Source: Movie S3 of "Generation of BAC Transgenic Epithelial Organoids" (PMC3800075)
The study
The authors work on a way to put bacterial artificial chromosomes (BACs), large enough to carry a whole gene with its own regulatory regions, into cultured mouse and human intestinal organoids, so that fluorescently tagged genes can be followed live without first making a transgenic mouse. Organoids are 3D epithelial cultures grown in matrigel with defined growth factors.

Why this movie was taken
It is a proof-of-concept live recording of one reporter line. A mouse small intestinal organoid carries a BAC with the lysozyme gene tagged with tagRFP (red); lysozyme is used as a marker for Paneth cells. The neomycin selection cassette was removed with tamoxifen-inducible Cre. Red is tagRFP; the grey image appears to be transmitted light. Single panel, Leica SP5 confocal, 1 frame per hour for 77 h. No clock or scale bar is visible in the frames supplied; pixel size, whether frames are single planes or projections, and the exact medium during filming are not stated.

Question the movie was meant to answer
Where in the organoid is the lysozyme reporter seen, and how do its signal and the organoid's shape behave over time?

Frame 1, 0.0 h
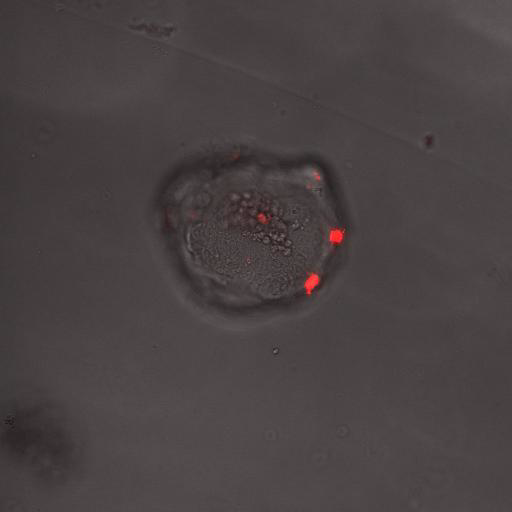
This organoid is a closed sac of small intestinal epithelium, one cell layer thick, with apical surfaces facing a lumen and basal surfaces against the matrigel. In such cultures, Lgr5 stem cells divide beside Paneth cells, which supply niche signals such as Wnt3 and EGF and package lysozyme into apical granules. Their other progeny mature into absorptive and secretory cells and are eventually shed into the lumen, and crypt-like buds grow where stem and Paneth cells gather. The BAC places tagRFP on lysozyme under much of the gene's own regulatory DNA, so the movie asks which cells switch the gene on, and whether they mark sites where buds form.

At the start the organoid is a compact, roughly rounded cyst with no elongated crypts, only a slight corner in its wall. Two strongly tagRFP-positive cells sit within the epithelium along one flank, separated by unlabelled wall, as expected if only scattered cells have adopted the Paneth fate. Fainter specks lie at the corner and elsewhere in the wall. Rounded bodies, probably shed dying cells, cluster over the lumen; the weak signal among them could be retained reporter or autofluorescence. Whether the two bright cells are predicting future crypts cannot yet be told.

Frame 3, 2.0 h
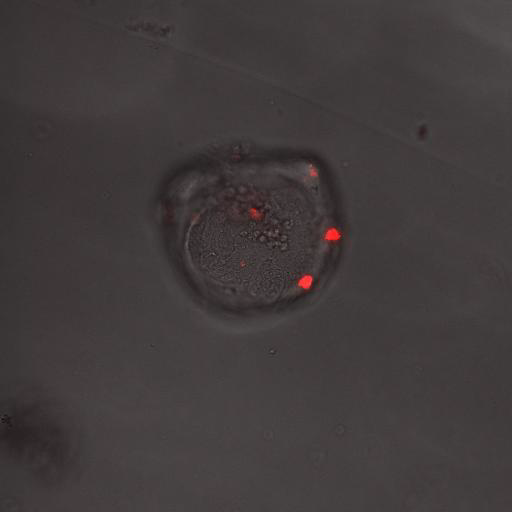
The epithelium is smoothing around its lumen: the folded inner contour along the lower wall at the start has become an even curve by 2 h, and the lumen looks rounder, with little change in the overall outline. Probably the cells are pumping ions into the lumen, with water following, so that mild pressure presses out the folds. Relaxation of wall contractility, or a small focus shift, could look similar.

The two strongly tagRFP-positive cells remain in the wall with nearly the same spacing, so they behave as resident epithelial cells rather than cells being shed. That fits Paneth cells, which in vivo are long-lived and non-dividing. The lower one has lost its short tail and looks more compact, perhaps as the wall around it reshaped. The corner keeps its faint specks but has not extended, and no new bright cell has appeared, so there is still no sign of a bud.

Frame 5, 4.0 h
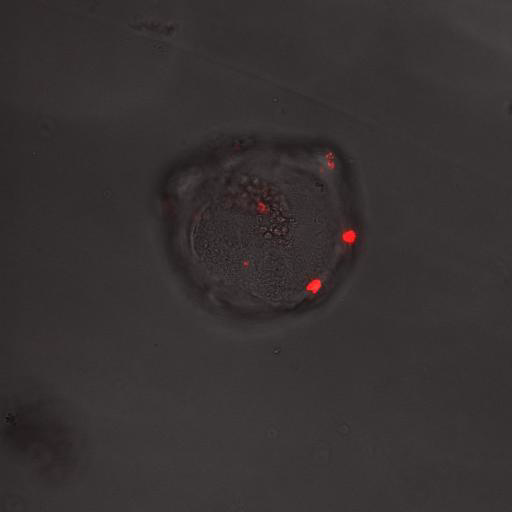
The organoid is now inflating as a whole. Its outline has widened by roughly a tenth in two hours, with gains in both 1 h steps, and the wall is moving outward on several sides. The two tagRFP-bright cells have moved apart by about the same proportion, and the stretch of wall between the upper one and the corner has lengthened even more, so the epithelium itself is being stretched. This is quick for growth by division, since intestinal progenitors typically take half a day or more per cycle. Fluid secretion into the lumen is therefore the likelier driver, which strengthens the earlier guess of lumen pressure, although division may contribute.

Both bright cells stay in the wall as it expands. At the corner, the faint signal now resolves into a small cluster of dots, which could be lysozyme-tagRFP in secretory granules of a weakly expressing Paneth cell, or fragments of a dying cell. The corner persists but has not elongated into a bud.

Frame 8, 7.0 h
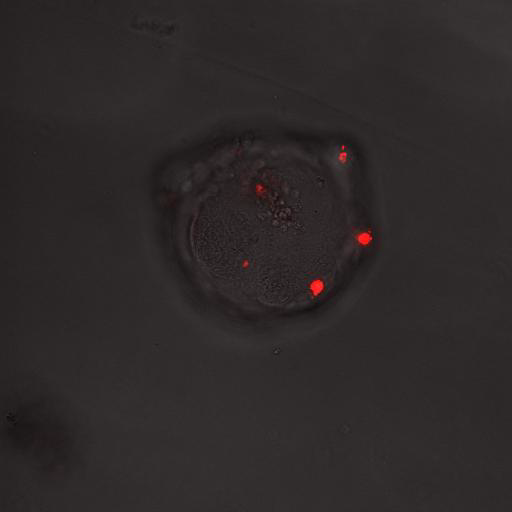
The organoid keeps swelling, but its wall no longer moves out evenly. The outline widens by about another tenth in three hours, while the upper tagRFP-bright cell is carried outward steadily, hour by hour, and the wall now forms a shallow second angle around it. The first corner has also sharpened with its dotted cluster inside, whereas the lower bright cell has hardly moved outward. Uniform lumen pressure alone would tend to round a sac, so these angles suggest local differences in the wall: softer or thicker patches, or cells beginning to shape a bud.

In other organoid studies, a Paneth cell commonly appears at a site before it buds, through niche signalling and apical constriction. Two signal-bearing sites fit that, but the lower bright cell shows that strong lysozyme expression does not guarantee it, at least yet. Small specks around the upper cell could be separate granules. The shed bodies shift within the lumen, consistent with loose debris.

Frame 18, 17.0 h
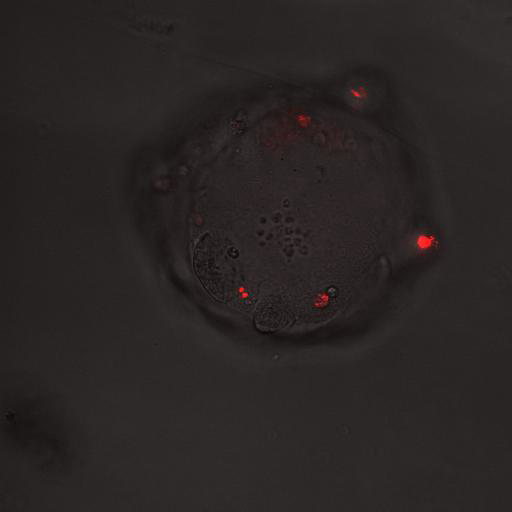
The organoid keeps inflating, now about 40% wider than at 7 h, while two tagRFP-bearing sites become small protrusions. The upper bright cell rides outward at the tip of a tapering bulge, with the lumen's inner edge left behind it, and the corner cluster now sits in a rounded knob. The wall between them has nearly doubled in length, so stretching is strongest there, probably through fluid pressure plus some division. The projections look like early crypt buds, with Paneth cells perhaps supplying niche signals, though cell identities and division are not visible.

The lower bright cell takes another course. A dark round body appears beside it by 10 h, then between 12 and 15 h its signal shrinks by about half and breaks into granules inside the wall's inner contour. It may be dying and shedding, or discharging granules; a focus change is less likely because the granules look sharp. My early reading of it as a stable resident of the wall now looks doubtful.

A third site grows meanwhile. A faint speck seen over the sac's floor in the first hours brightens and becomes a pair of granules by 11 h, farther along the lower wall and separate from the original lower cell. By 17 h it sits beside lens-shaped patches of finer-grained, probably thicker epithelium, possible crypt primordia.

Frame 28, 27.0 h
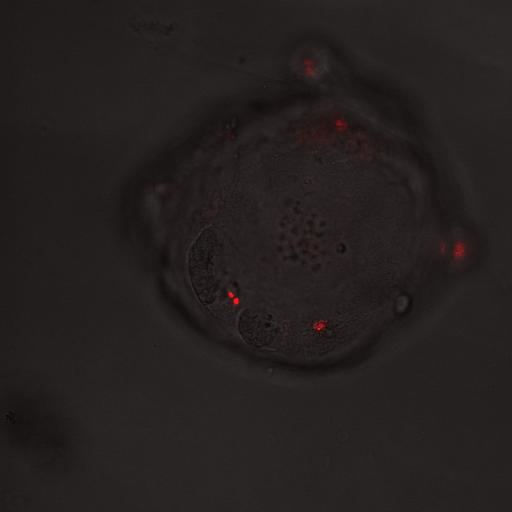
Swelling has slowed: the organoid widens by only about an eighth in ten hours, while both buds keep extending. Water entry or the wall's ability to stretch may be declining. The corner knob has become a rounded head on a narrower neck and shifted along the wall, and the wall near it now stands apart from the lumen's inner edge. Probably tissue is being shaped locally there, by apical constriction or division, rather than merely inflated.

In the flank bud, the tagRFP-bright cell stays near the tip, and a fainter patch appears on its lumen-facing side from about 22 h. This could be a second reporter-positive cell or released granules. The sharp dimming between 25 and 27 h looks blurred, and the knob's signal fades then returns, so focus shifts are likelier than gene shutdown.

The lower cell's granules become more compact but follow the expanding wall outward for ten hours. That weakens my suggestion of shedding; partial granule discharge or a dying cell retained at the wall remain possible.

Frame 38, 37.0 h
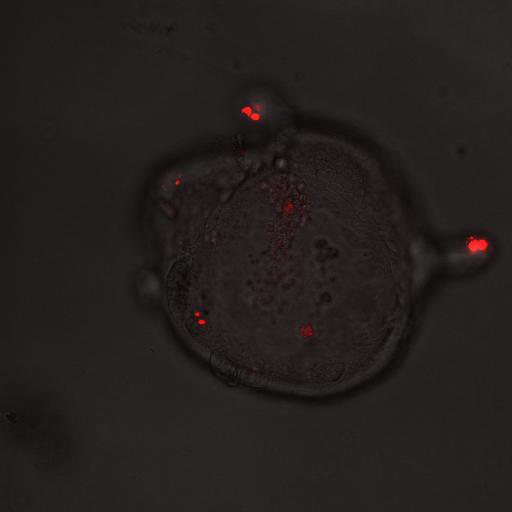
The epithelium has stopped inflating and rounds up between its buds, which now stand out as separate crypt-like structures. Between 32 and 34 h the upper wall pulls inward, bringing the knob with it, and fine folds appear nearby by 34–35 h; the lower wall still creeps outward. A small fluid loss or local contraction could relieve tension here, though a focus change may contribute. The flank bud becomes a narrow-necked finger with tagRFP-bright granules at its tip, where Paneth cells would support stem cells.

Both buds' signals sharpen and brighten together by 32 h, and the flank bud only regains its 24 h brightness, which supports a focus change over gene shutdown or new accumulation. New faint specks appear from about 33 h at another corner, on the far side of the knob from the flank bud. A small knob on the opposite wall has no visible reporter.

Rounded bodies gather inside the knob's base by 35 h, and weakly labelled specks extend into the lumen, probably shed cells. The original lower cell's granules follow the wall until 35 h, then jump inward within one hour while the wall stays put, and round up in the lumen, as expected of shedding. In Paneth cells, complete degranulation can be followed by extrusion into the lumen (PMC8172987). The other lower pair stays in its thick patch, and a third faint speck now lies in the lower wall beside the next patch.

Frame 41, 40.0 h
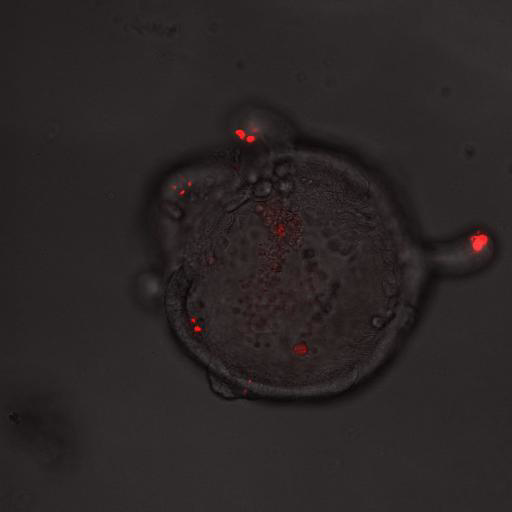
The epithelium is now slackening, not just pausing. The upper wall retreats at every hourly step, carrying the knob with it, while the lower wall and flank bud hardly move, so the sac loses roughly 6–7% of its height. On the lower flank, the lens of thick wall seen since about 17 h now stands in side view as a crescent with visible cell borders, and the lower wall shows as a clearer band. Cells may be growing taller as lumen pressure falls, but part of this is an already thick patch turning edge-on or coming into focus. A slow fluid leak or reabsorption fits better than a sudden rupture; contraction near the knob could add to it.

Rounded bodies inside the knob's base increase from one clear body to a cluster, probably shed or rounding cells, and the labelled luminal debris shifts downward with the retreating wall. A second small bulge stands out on the lower wall, with a tagRFP speck beside its base.

Both buds keep strong tagRFP, and the corner beyond the knob gains separate specks, perhaps further Paneth cells. Two lower signals now have clearly different fates: the separate granule pair stays within the crescent, whereas the original lower cell's round remnant lies free in the lumen, well inside the wall. That supports shedding.

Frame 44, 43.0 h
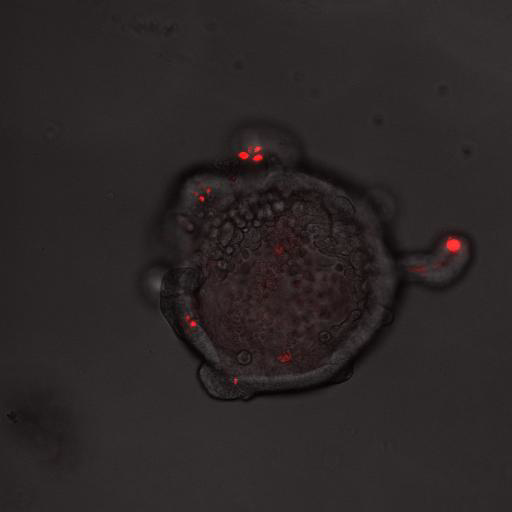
The organoid is now deflating on more sides. The upper wall keeps retreating, and the flank wall joins in with steps that grow each hour, so the sac loses about a tenth of its width and height. Its wall thickens, with clearer cell borders, and small bulges stand out on its outer surface, the lower one with a tagRFP speck at its base. Cells thus appear to grow taller as the lumen empties, favouring fluid loss over contraction confined to the knob. Rounded bodies crowd beneath the upper wall, where shed cells may be packed into less space.

The flank bud is pulled inward at nearly constant length, so it behaves as a formed structure, not a pressure blister. Its tip signal condenses into a round body, while a thin tagRFP streak appears along the bud's axis at 41 h and reaches toward the neck by 43 h. This could be lysozyme discharged into the bud's narrow lumen, though a slender labelled cell or focus shift is possible.

The original lower cell's remnant stays loose in the lumen, and the retreating sac brings it close to the lower wall again without its re-entering the epithelium. The separate granule pair lies within the thickened crescent, as expected of resident Paneth cells.

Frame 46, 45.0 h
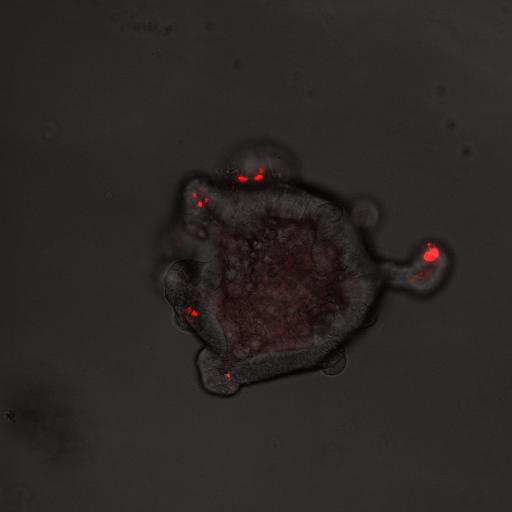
Deflation now quickens and the lumen takes most of the loss: the sac narrows by roughly a tenth in two hours while its cavity narrows by about a quarter. The wall thickens nearly all round and shows fine radial striations, as expected of columnar cells regaining height as stretch is relieved. Shed material packs more densely inside: the luminal signal gains about a third in brightness per area while its total in this plane falls only slightly. That suggests water leaves and the contents stay, so reabsorption fits better than a leak. The shed remnant of the original lower cell, a distinct clump against the lower wall at 44 h, can no longer be told apart by 45 h.

Where the wall retreats, some tagRFP-bearing sites stay put. The granule cluster at the upper corner and the speck in the lower knob hardly move, so angles sharpen around them, probably because crypt-like tissue is stiffer or held by matrigel. The flank bud and upper knob instead travel inward with the wall.

Within the flank bud, the streak withdraws from the neck into the head, yet the luminal signal draws out into a faint point facing that neck at 44–45 h. At 45 h a fine labelled line also runs from the lower knob's speck to the lumen. Both hint at narrow crypt lumens opening into the sac, though slender cells remain possible.

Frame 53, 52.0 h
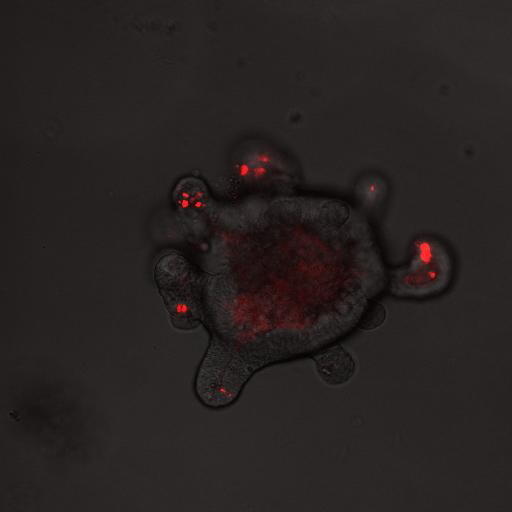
The organoid shifts from deflating to budding: the central sac nearly holds its outline, while several bulges become crypt-like protrusions. The lower corner lengthens hour by hour into a broad, striated finger, and its tagRFP specks travel outward with the tip. My earlier view that such sites simply stayed put as the wall retreated therefore looks incomplete, since the tissue is also extending. Division, cell movement into buds and apical constriction probably contribute, though none is resolved.

Reporter signal grows in several buds. The upper corner becomes a rounded head with about four bright clusters, and the flank bud gains a second spot as its head widens, consistent with Paneth cells accumulating granules or new ones maturing. A rounded upper bud shows a speck only from 46–47 h, and a blurred bud behind the upper corner shows one from about 46–48 h, so visible lysozyme can follow bud formation, although both are out of focus. The lower bulge enlarges without clear signal.

Luminal signal also strengthens as debris compacts, through concentrated shed cells, secreted reporter or autofluorescence. From about 48 h a faint labelled streak crosses the sac wall toward the flank bud's neck, as expected if that crypt opens into the sac.

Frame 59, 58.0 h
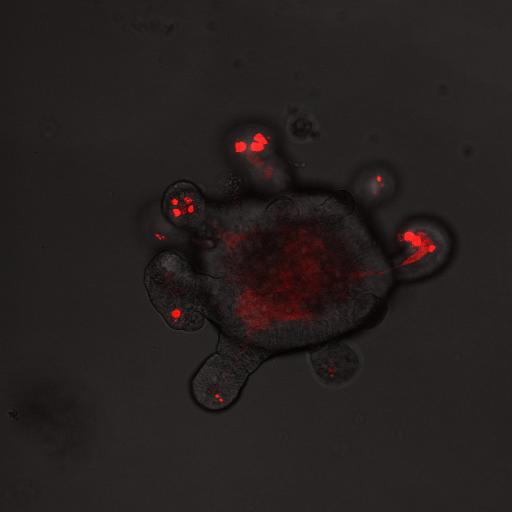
The flank bud now appears to share a drainage path with the central lumen, as a crypt would. Reporter signal in its head rises by more than half and tapers into the neck, while from 55–56 h the faint streak in the sac wall opposite brightens and nearly joins it by 57–58 h. Paneth cells secrete apically, so this probably marks discharged lysozyme in a narrow channel. The streak is stronger on the sac side at first, however, so luminal material entering the neck, or the channel coming into focus, is also possible.

The central sac barely changes size while buds keep maturing. The upper bud lengthens, carrying three bright clusters outward with fainter signal trailing toward the sac, and the upper corner's four clusters spread into a ring, as expected of apical granules facing a small lumen. The specks in the blurred bud behind that corner become clearer, and a faint one appears in the lower bulge I had called unlabelled, again suggesting that detectable lysozyme can follow budding.

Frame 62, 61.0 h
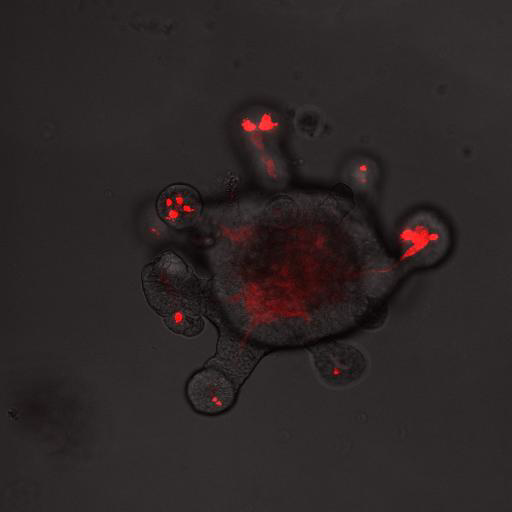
The buds keep maturing as crypts while the central sac holds its size, and their lumens now look joined to the main cavity. The flank bud's streak persists in all four hourly frames, running nearly unbroken from its head through the neck, where the sac wall tapers toward it. That persistence makes a passing focus shift less likely and favours a narrow channel holding secreted lysozyme or luminal material, though the direction of flow is unresolved. Luminal signal also draws into a point toward the lower finger's neck, suggesting a second opening.

The upper bud lengthens outward, mostly by 59 h, keeping its bright clusters at the tip with a thin labelled trail behind, as expected of Paneth cells around a crypt lumen. Signal in the flank head fills in, and the lower bulge's speck becomes compact and brighter, probably through granule accumulation, with focus contributing.

Beside the lower finger, the large hooked bud shows a weak central streak, probably signal in its own lumen. The small round lobe carrying the bright tagRFP spot stands out more clearly at its base. That lobe already showed as a ball behind the hooked bud at 45 h, so it is more likely a neighbouring bud coming clear than a new branch.

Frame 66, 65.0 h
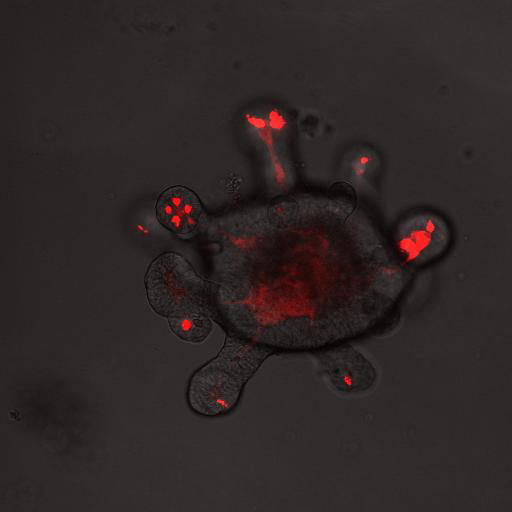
The buds are organising around their own lumens while the central sac holds its size. In the upper corner bud, the tagRFP clusters settle into a rosette around a dim centre by 65 h, as expected of Paneth cells viewed end-on with apical granules facing a small crypt lumen. In the upper bud, two faint patches become a continuous thread from the tip toward the neck by 63–65 h, probably secreted lysozyme in a narrow channel. The hooked bud's central streak becomes more distinct, while the small bud with the bright spot rounds up as a separate ball at its base. Weak signal also runs through the lower finger's neck, supporting its opening to the sac.

The flank bud's streak instead breaks up, leaving a short patch in the sac wall, so its channel may be narrowing, emptying or leaving focus. One bright piece separates toward its tip, perhaps a distinct cell.

The lower bulge lengthens outward with its speck; folded internal contours at 62–64 h then fade, so a brief lumen opening is uncertain. A round bud overlying the sac shows a faint central spot more clearly from 63 h, perhaps early lysozyme.

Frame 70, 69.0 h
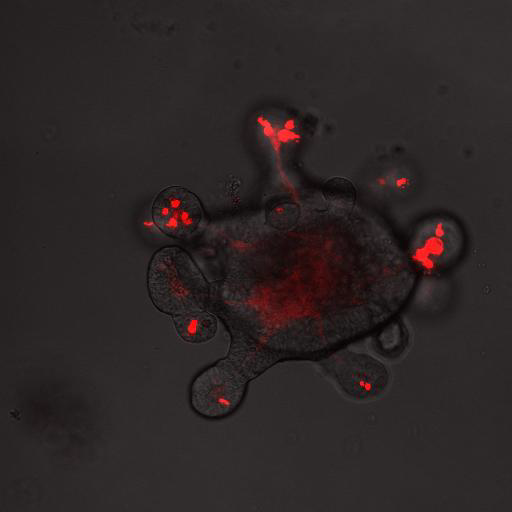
The established crypts keep remodelling while the central sac changes little. In the upper bud, the tagRFP thread that had stopped short of the neck becomes thinner and reaches the sac wall by 68–69 h. This supports a narrow crypt lumen carrying secreted lysozyme, although the opening itself is not resolved. The two signal masses at its tip separate into about four pieces, probably neighbouring Paneth cells or granule groups shifting apart as the head reshapes.

The flank bud and lower bulge move outward with their labelled cells. The bulge's speck resolves into two, and the flank mass breaks into rounded lobes, though rotation could expose existing pieces. The blurred bud between the upper and flank buds first extends, then swings sideways, fastest from 67 to 69 h. Its two spots spread apart, so growth or release from neighbouring tissue may be bending it.

The upper corner's rosette loosens while its head widens slightly, so my "settled" arrangement was not fixed. Beside the lower bulge, a small unlabelled bud shows a clear centre by 69 h, possibly a lumen coming into focus.

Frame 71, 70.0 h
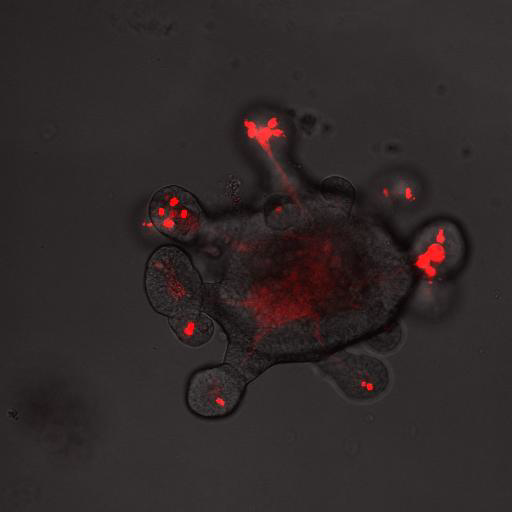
The buds are bending at their bases while the central sac stays the same size. The upper bud's head swings sideways as its foot stays put, and its tagRFP thread goes from curved to straight without breaking. The thread moves with the bud's long axis, as expected of secreted lysozyme held in a crypt lumen rather than loose debris. Its tip masses draw together again, so the four pieces at 69 h were probably a changing view of the same Paneth cells. The blurred bud beside it keeps swinging toward the flank bud.

The central luminal signal now extends more clearly in two points through the lower wall, one toward the lower finger's neck and one toward the lower bulge, suggesting that both crypts open into the sac. In the upper corner bud, the four clusters persist and a weak haze appears on the neck side, possibly discharged lysozyme.

The small bud beside the lower bulge loses its clear centre, so my suggestion of a lumen there is weaker; tilt or focus could explain both views.

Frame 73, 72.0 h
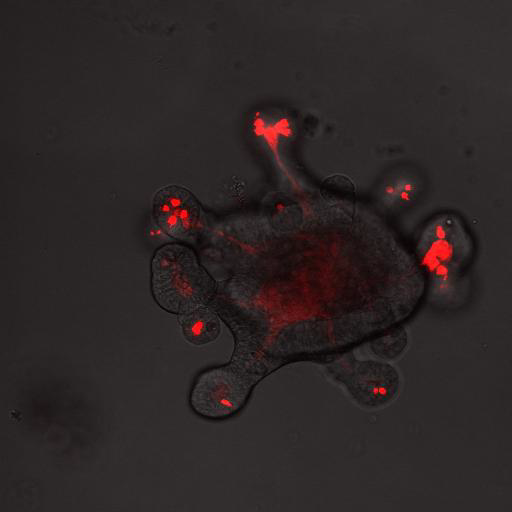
The upper corner crypt now appears to join the central lumen too. The weak haze on its neck side draws out by 72 h into a thin tagRFP streak running from its head toward the luminal signal, probably discharged lysozyme in a narrow channel. Because it sharpens only in the last frame, a channel tilting into focus, or luminal material entering the neck, remains possible.

The upper bud's thread stays continuous, bends slightly again and widens where it meets the sac wall, further supporting a crypt lumen. The blurred bud has nearly stopped swinging; one of its two spots resolves into a pair by 71 h, and the three draw closer together, probably neighbouring Paneth cells coming into view as the head turns.

The flank wall and its bud move outward together by about 3% of the sac's width, so the sac itself is broadening slightly on that side, while the lower finger's neck looks more indented. The sac may thus be reshaping locally around its crypts, though tilt could contribute.

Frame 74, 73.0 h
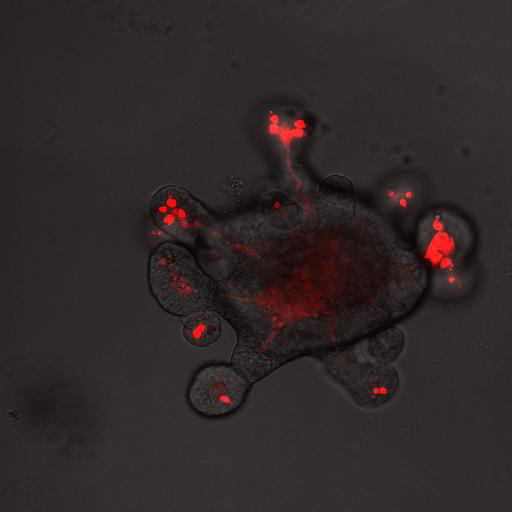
The upper crypt keeps bending at its stalk, its head swinging toward the flank bud while its foot stays fixed on the sac wall. Its tagRFP thread stays continuous but gains a kink in the stalk, as expected of secreted lysozyme filling a flexible narrow lumen. At the tip, the merged mass resolves again into four rounded bodies around a weaker centre that funnels into the thread. Their return supports four lasting Paneth cells or granule clusters discharging into a shared lumen, though rotation also changes the view.

The upper corner's streak persists, with brighter pieces in its neck, making a one-frame focus effect less likely. Luminal signal also draws out more clearly toward the hooked bud, a possible further opening. The lower finger's head looks more sharply set off from its neck, through constriction or tilt.

Below the flank bud's main mass, a faint patch sharpens into a distinct spot. It lies in a separate, blurred round bud partly hidden beneath the flank bud, and is probably coming into focus rather than newly expressed. The central sac barely changes.

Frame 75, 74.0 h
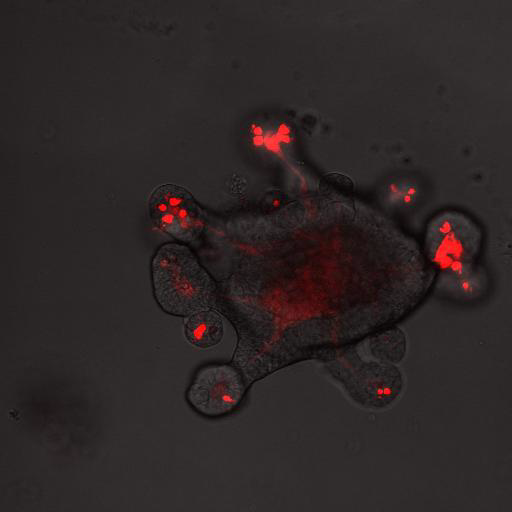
The upper crypt bends sharply at its base, but this time its head swings away from the flank bud and toward the upper corner crypt, the opposite of its swing in the hour before. Its foot hardly moves, and the four tagRFP-bright bodies keep their arrangement, so the head turns as a unit. The thread straightens along most of the stalk, stays continuous and now bends near the sac, as expected of secreted lysozyme in a flexible lumen. Uneven growth, contraction or a change in tethering to the matrigel could drive the swing.

The flank wall pushes outward by about 3% of the sac's width in this hour and carries the flank bud with it. The lower spot travels farther because it belongs to the separate, blurred bud beneath, whose own head swings outward. A darker gap opens beside the flank bud's main mass, perhaps where Paneth cells border a lumen.

A thin streak appears clearer in the lower bulge's neck, strengthening its connection to the sac.

